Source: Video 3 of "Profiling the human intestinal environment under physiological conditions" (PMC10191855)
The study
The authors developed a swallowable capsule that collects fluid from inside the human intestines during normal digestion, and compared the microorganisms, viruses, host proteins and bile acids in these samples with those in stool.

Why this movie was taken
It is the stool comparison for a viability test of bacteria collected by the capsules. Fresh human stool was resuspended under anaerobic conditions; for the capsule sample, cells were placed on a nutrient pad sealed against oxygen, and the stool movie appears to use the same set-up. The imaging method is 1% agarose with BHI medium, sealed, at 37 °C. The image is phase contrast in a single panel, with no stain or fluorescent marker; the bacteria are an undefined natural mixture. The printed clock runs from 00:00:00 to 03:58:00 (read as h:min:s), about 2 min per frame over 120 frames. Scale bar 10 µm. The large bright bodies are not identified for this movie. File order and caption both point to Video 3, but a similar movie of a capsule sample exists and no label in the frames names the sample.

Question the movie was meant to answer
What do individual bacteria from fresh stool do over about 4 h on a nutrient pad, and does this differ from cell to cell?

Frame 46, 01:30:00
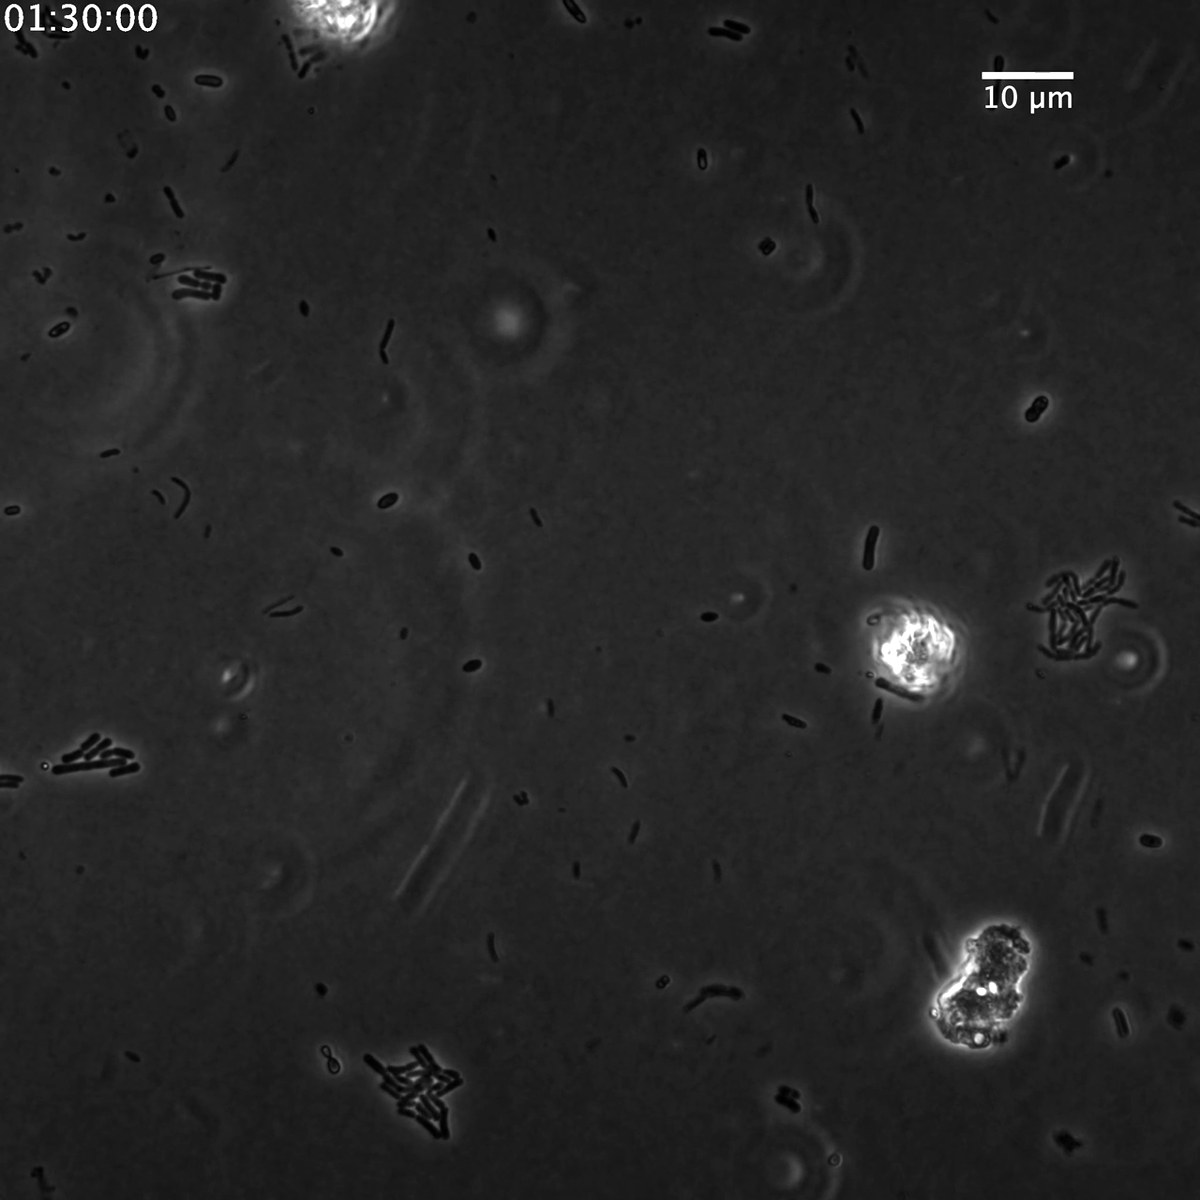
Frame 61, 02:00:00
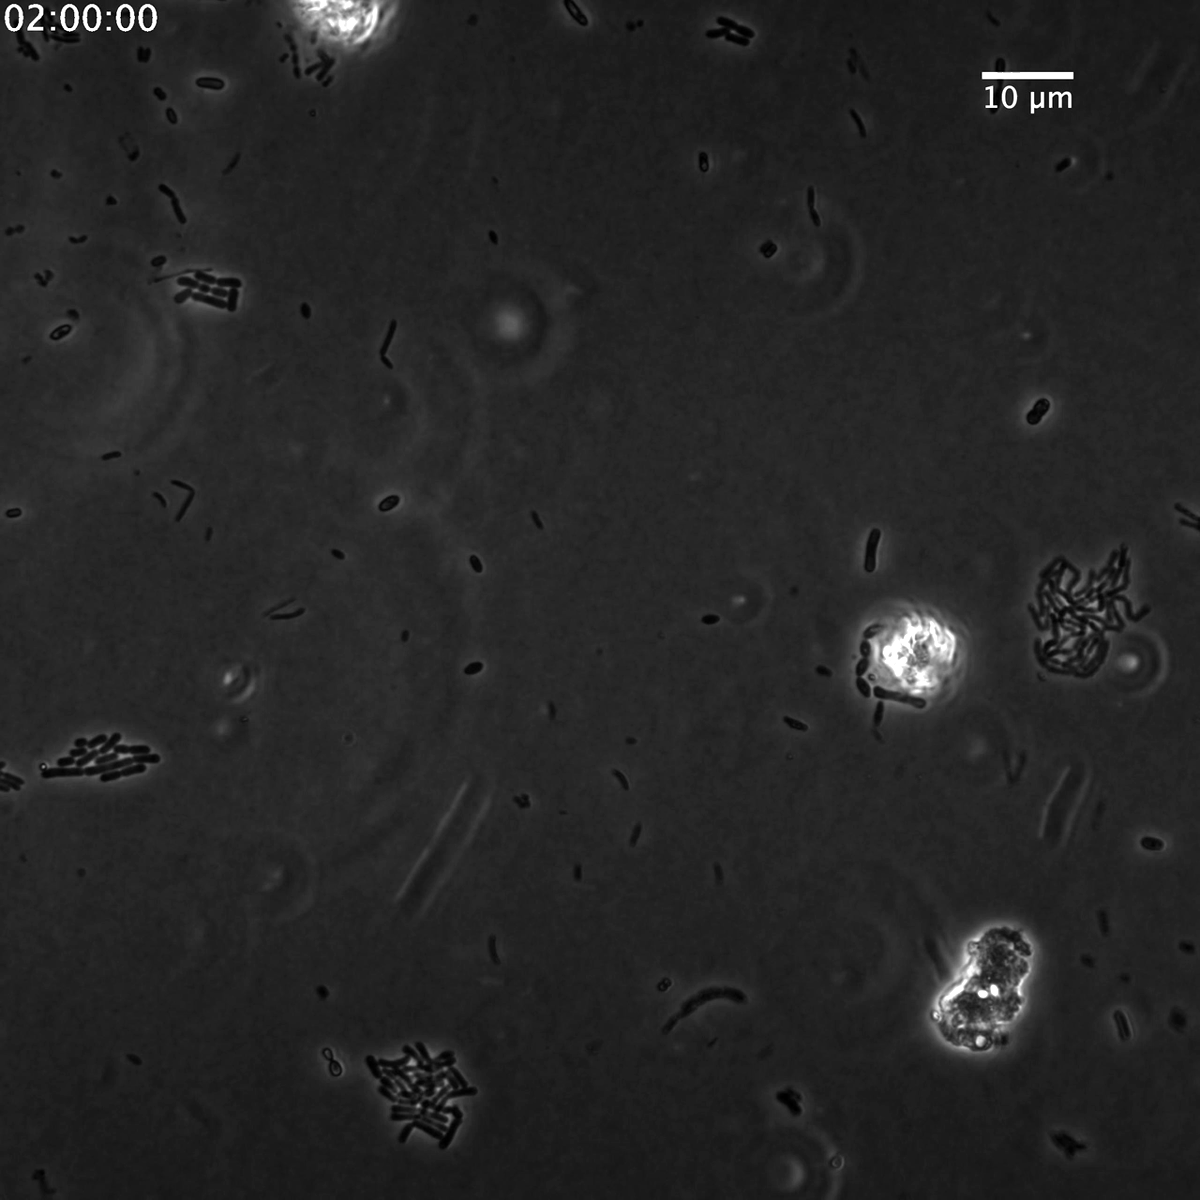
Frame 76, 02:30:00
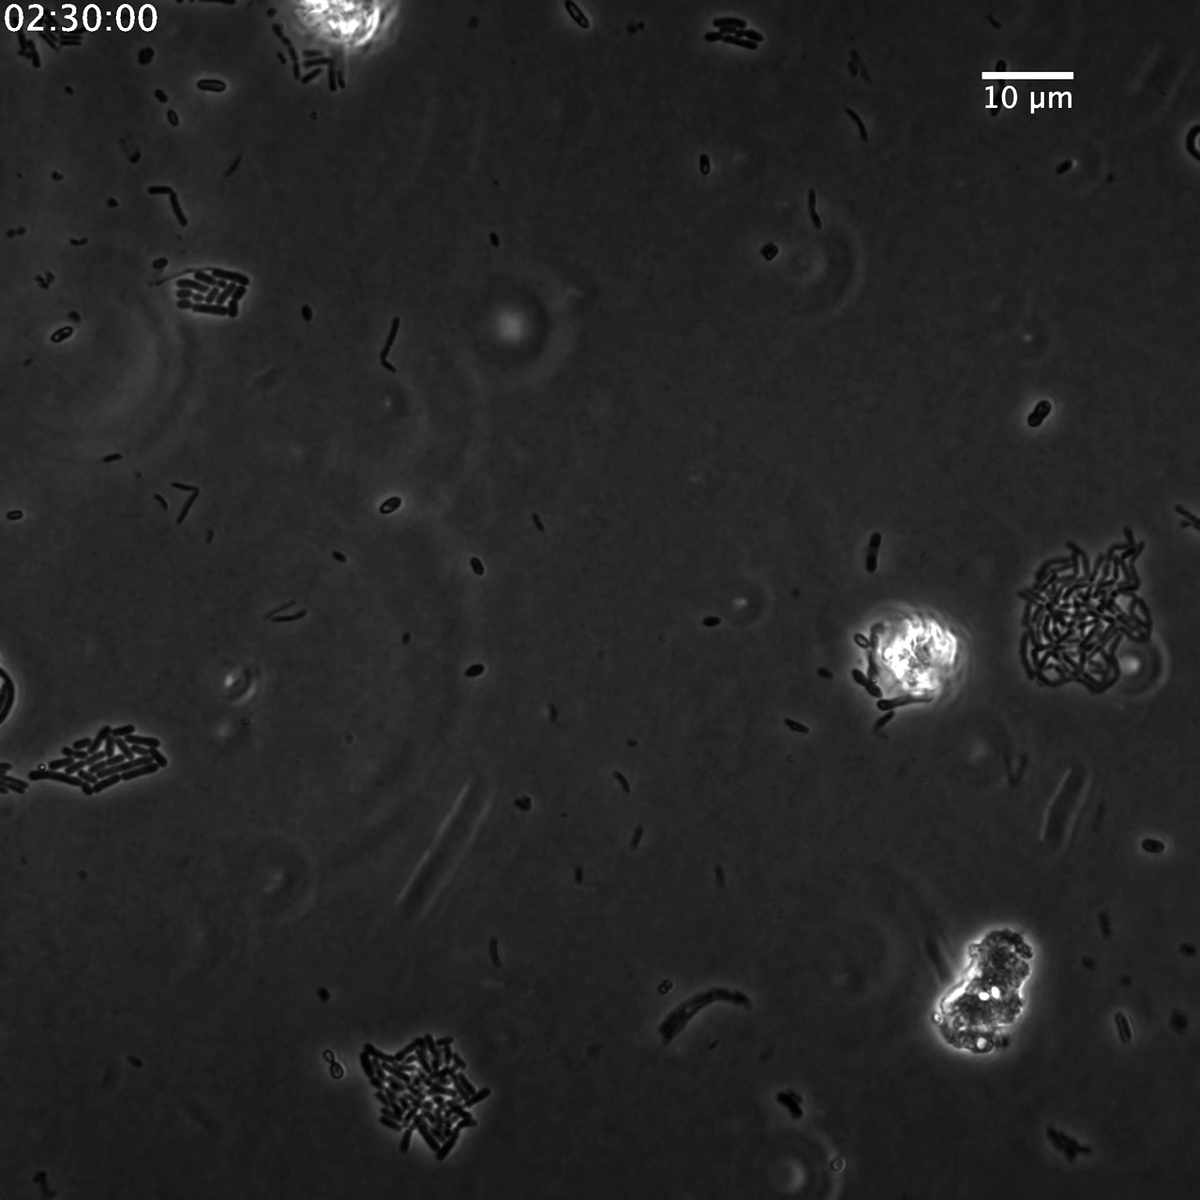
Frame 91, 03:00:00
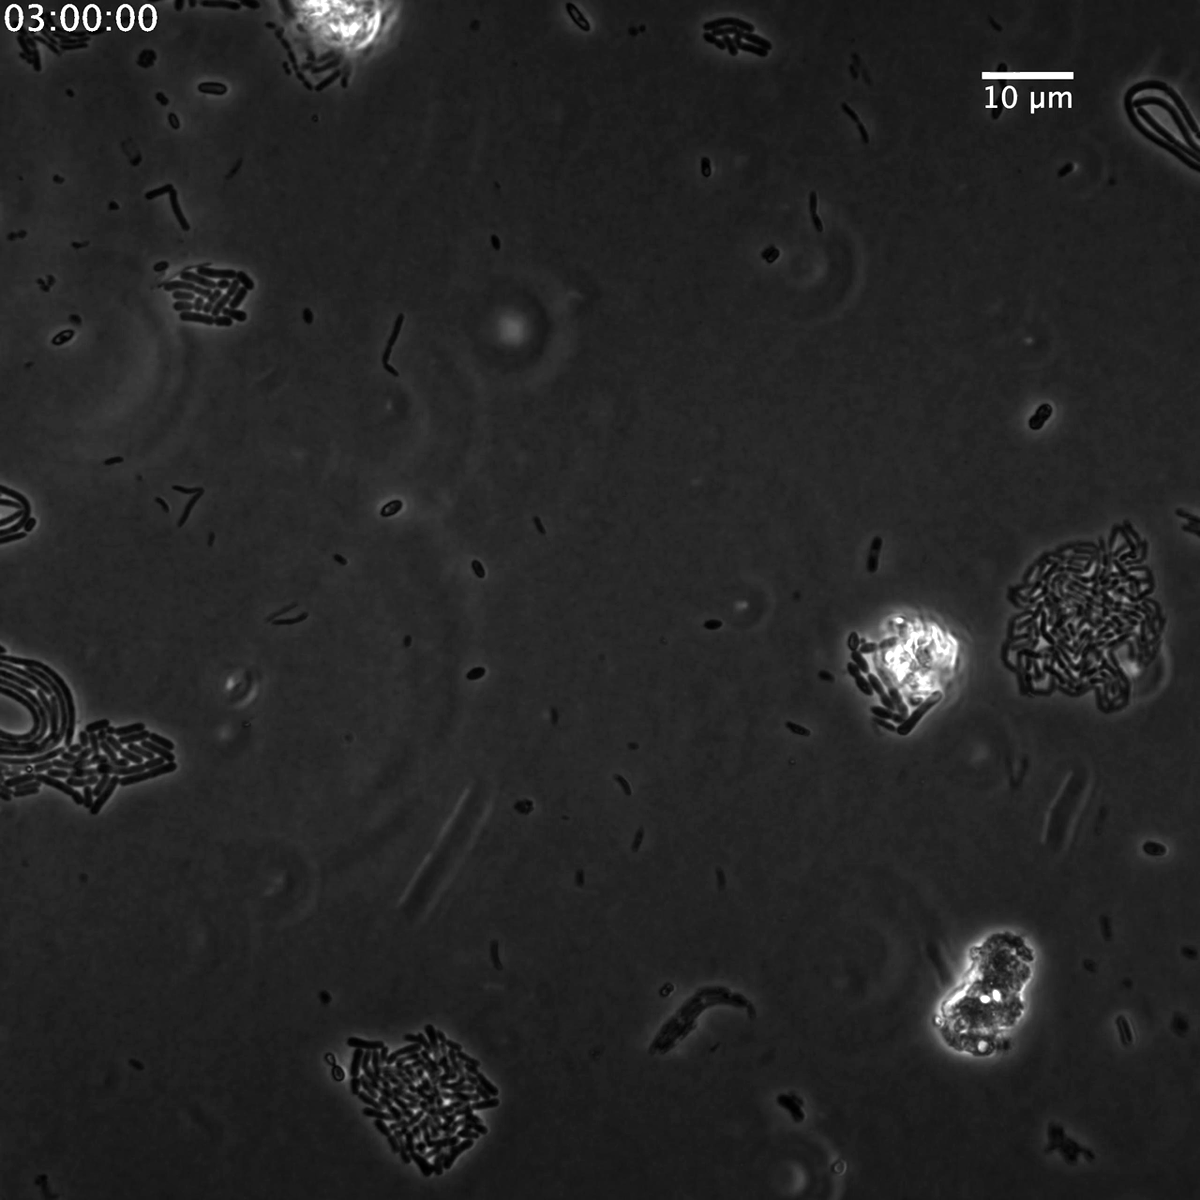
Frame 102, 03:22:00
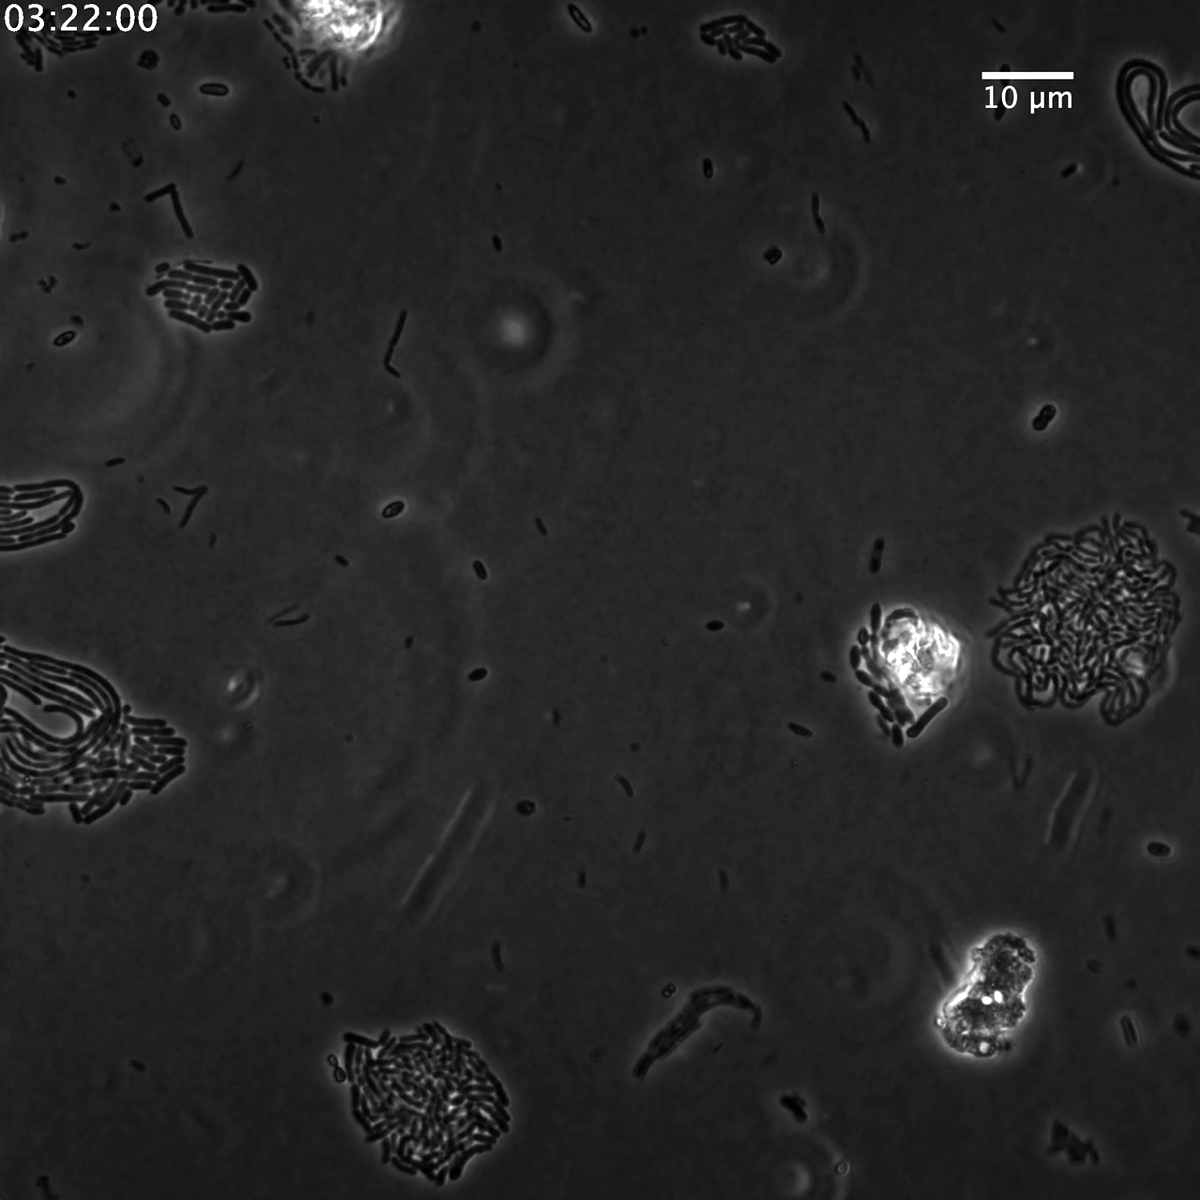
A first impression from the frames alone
Two of the three large bright bodies sprout dark cells at about the same time. The notes follow the lineage on the central round body, first a pale oval outline at about 01:28 and then dark ovals by about 01:42. The sheets show a second case that the notes miss: small dark cells appear beneath the top-edge body at about 01:14-01:28, rearrange, and build a small clump that stays against it to the end. The irregular granular body shows no comparable outgrowth. Inference: such bodies may carry bacteria that start late, as attached cells, spores or cells feeding on the particle, or may simply hide early growth in their halo until it spills out. If it is carriage, particle-attached cells would be a separate viable fraction that counts of isolated cells miss. The top body is partly out of view, so two cases are only suggestive.

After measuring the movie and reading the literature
Stool bacteria beside debris come into view
Bacterial clumps that seem to sprout late from two bright particles in stool did not share a late start: at one, a cell was already growing in view at the first frame, and at the other a chain of cells came into view at the particle's edge, probably after being hidden by its glow.

The first reader saw dark bacteria appear beside two of three bright bodies in stool at about the same time and asked whether such particles carry a late-starting viable fraction. The clumps are real at 2 of 3 bodies. The shared late start is not.

At the top-edge body, a dark cell is already in focus at the margin in frame 1. It lengthens from 2.26 to 3.67 µm by frame 40 and looks like a dividing pair by frames 6-8. A blurred object is in the halo from frame 1, and blurred cells dip in and out of focus beside the pair by about an hour. In the reported window a longer cell or pair arrives along the lower rim and joins them. So this clump combines growth of a visible cell with cells moving into view.

The central body is the better case, but it is one lineage. A pale outline at its upper left becomes a chain of oval cells. That spot starts to change at about 01:06, some 16 min before the outline, while two control sectors stay flat; the sector just above changes too. About four cells come into view within some 20 min, too fast for one ordinary cell dividing, whereas the clump later takes about 40 min to double by eye count. Several cells therefore probably existed out of sight. A check weakens the speed argument: dark area doubles in 28-38 min during emergence and 39-54 min just afterwards, a modest contrast. The spot was nearly quiet before 01:06, so the cells may also have moved there. The ring-like outline needs no spore, because it recurs in the established chain.

The irregular body gives no outgrowth. In the capsule-sample movie, the one similar bright body gives none, and the colonies examined beside debris come from cells visible in frame 1.

Attachment, spores and feeding on the particle are all untested: no stacks, stains or beads exist, and the body interiors are saturated.

The passages read in the source paper give only an overall regrowth fraction, and its figure shows device samples; the Reporting Summary had no readable text. Live human gut bacteria on insoluble food residue are known from bulk culture. What remains is a counting caution: a halo can hide cells that later become a colony. Interest is low.

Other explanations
1. Cells attached to the particle: compatible with the central chain hugging the body for 2.5 h. Against: 1 of 3 bodies here and 1 of 1 similar body in Video 2 give nothing, and cells landing near debris by chance would look the same. Simple contact at time zero about 0.6; a biologically distinct attached fraction about 0.1.
2. Spore germination at the central body: suggested by the ring. Against: no bright spore is resolved, the ring recurs in dividing cells, and about four cells appear within 20 min. The halo could hide a spore. About 0.05.
3. Feeding on the particle: the pad holds rich BHI medium and 3 of 3 measured free clusters grow too; erosion cannot be judged in saturated interiors. About 0.03.
4. A cell or chain moving in from elsewhere at about frame 34: cells do move at the top body and the quiet spot before frame 34 allows it. About 0.15.
5. Drift or focus alone: drift is slow and two control sectors are flat; it contributes at the cut-off top edge. About 0.05.
6. Shared synchronous late start: contradicted at the top body by frame 1. About 0.03.

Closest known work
PMC6348960 (passages opened) is nearest: human faecal bacteria that colonise washed wheat bran residue were enriched and isolated; it calls earlier evidence for a distinct community on faecal particles inconclusive. Same: live gut bacteria associated with insoluble particles. Differs: bulk culture on a known substrate, no single-cell time-lapse.
PMC10191855 (passages opened): same movie and viability test; reports an overall regrowth fraction only.
PMC9895076 (opened, word search empty; abstract): fibre films as niches for gut bacteria in batch fermentation.
Left as new: one time-lapse example of a lineage coming into view from beside unidentified stool debris. None was found in the searches, which cover titles and abstracts only.

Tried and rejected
A fixed dark-pixel threshold on whole regions was swamped by background flicker, and some regions were misplaced. Lengths in a check failed (scale bar missed) and were replaced by a check. Registering the central body on its own interior failed and the a check sectors were centred wrongly; a check replaced both, registered on the irregular body. Free-colony areas in a check used misplaced boxes and were discarded. The a check null was high at frames 36-40, which led to the halo-change tests. The chain-length speed (16 min) was checked by dark area, which did not reproduce it (28-38 min), so it no longer carries the argument. Dark area also includes neighbouring cells and slows late (about 90 min over frames 90-120), so it is not a clean growth rate. Oval counts are by eye.

